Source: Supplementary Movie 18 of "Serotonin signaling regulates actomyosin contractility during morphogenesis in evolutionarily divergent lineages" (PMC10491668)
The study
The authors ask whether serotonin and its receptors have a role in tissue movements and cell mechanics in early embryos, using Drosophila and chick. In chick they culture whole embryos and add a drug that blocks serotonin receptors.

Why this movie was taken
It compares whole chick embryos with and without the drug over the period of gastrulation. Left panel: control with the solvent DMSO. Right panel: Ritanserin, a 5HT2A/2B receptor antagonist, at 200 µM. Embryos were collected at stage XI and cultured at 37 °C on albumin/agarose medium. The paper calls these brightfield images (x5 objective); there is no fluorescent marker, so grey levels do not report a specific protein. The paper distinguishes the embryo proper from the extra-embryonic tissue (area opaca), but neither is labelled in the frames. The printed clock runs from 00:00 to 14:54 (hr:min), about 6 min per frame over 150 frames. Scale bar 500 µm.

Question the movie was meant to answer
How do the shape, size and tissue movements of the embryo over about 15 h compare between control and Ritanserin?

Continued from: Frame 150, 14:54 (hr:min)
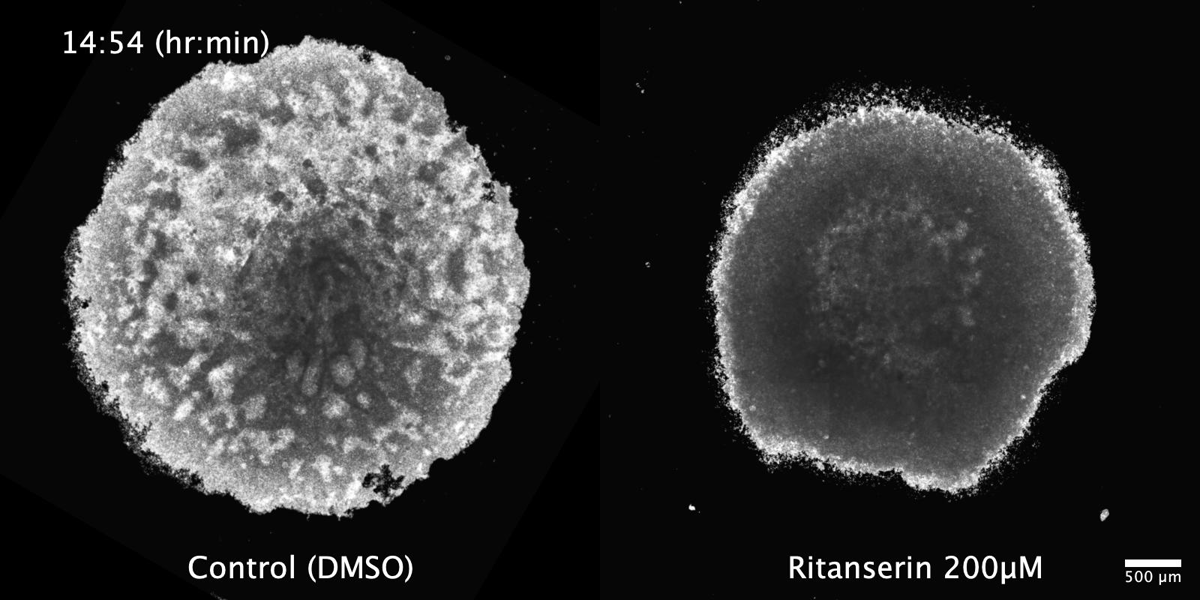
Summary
In normal chick embryos, area opaca edge cells crawl outward on the vitelline membrane and tense the disc, while epiblast contraction and intercalation drive paired vortices that build the primitive streak (PMC7511600). The control does both. Its disc spreads slowly from about 3.6 mm, and its notches smooth out by 09:30; spreading then speeds up steadily, reaching about 4.2 mm at 14:54. Directed tissue movement begins at about 07:00. By 09:30 two mirror-image vortices flank a midline stream, which quickens from about 40 to 150 µm/h by 13:00. As it does, the presumed hypoblast clears from the centre, posterior islands elongate toward it, and from 14:06 a faint strand lies on the midline, probably an early streak.

The Ritanserin blastoderm recoils along one side before 01:54, dragging a broad sector of tissue inward, and never spreads beyond its starting width. Its rim brightens and looks fringed, and its central network fades to a faint ring-like mesh. Its tissue only drifts slowly, without mirrored vortices or a midline. Outward traction probably never exceeded tissue tension.

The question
The movie answers most of it. Size and shape are clear: between 00:00 and 14:54 the control widens by about 0.6 mm, rounding up until about 09:30, whereas the Ritanserin embryo ends about 0.15–0.2 mm narrower with flattened sides. Tissue movement is also clear: the control makes paired gastrulation flows from about 08:00 and the treated embryo does not, a difference also visible in the paper's movie of tissue tracks. The streak itself is probable, not certain, because no groove is visible and brightfield mixes epiblast with lower layer. Late slow flow in the treated centre is harder to judge because its texture fades. One embryo per condition, different starting centres and a high dose leave toxicity or uneven attachment as alternatives to receptor block.

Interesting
First, control spreading is slowest at about 07:30, just as midline flow starts, and then both accelerate together. Gastrulation flow and edge traction could reinforce each other through tissue tension, or both could follow the same developmental clock. The timing is well measured, the link is a guess. Cutting the rim free of the membrane, or blocking myosin only in the posterior epiblast, would separate them.

Second, the treated embryo lacks both outward spreading and vortex flow. Serotonin receptors could support contractility in both places, or failed attachment could remove the tension that flow needs. The double loss is fairly secure, its cause is not. A dose series, drug washout, local drug beads and viability dye would test it.

Third, the treated rim becomes bright, broad and fringed instead of advancing (from 07:36 on). Edge cells may round up, pile up or lose cohesion. Confidence in the brightening is high, but in cell shedding low, because overexposed rim tissue turns black and exaggerates the fringe. Unsaturated imaging with membrane and E-cadherin labels would show whether cells leave the sheet.

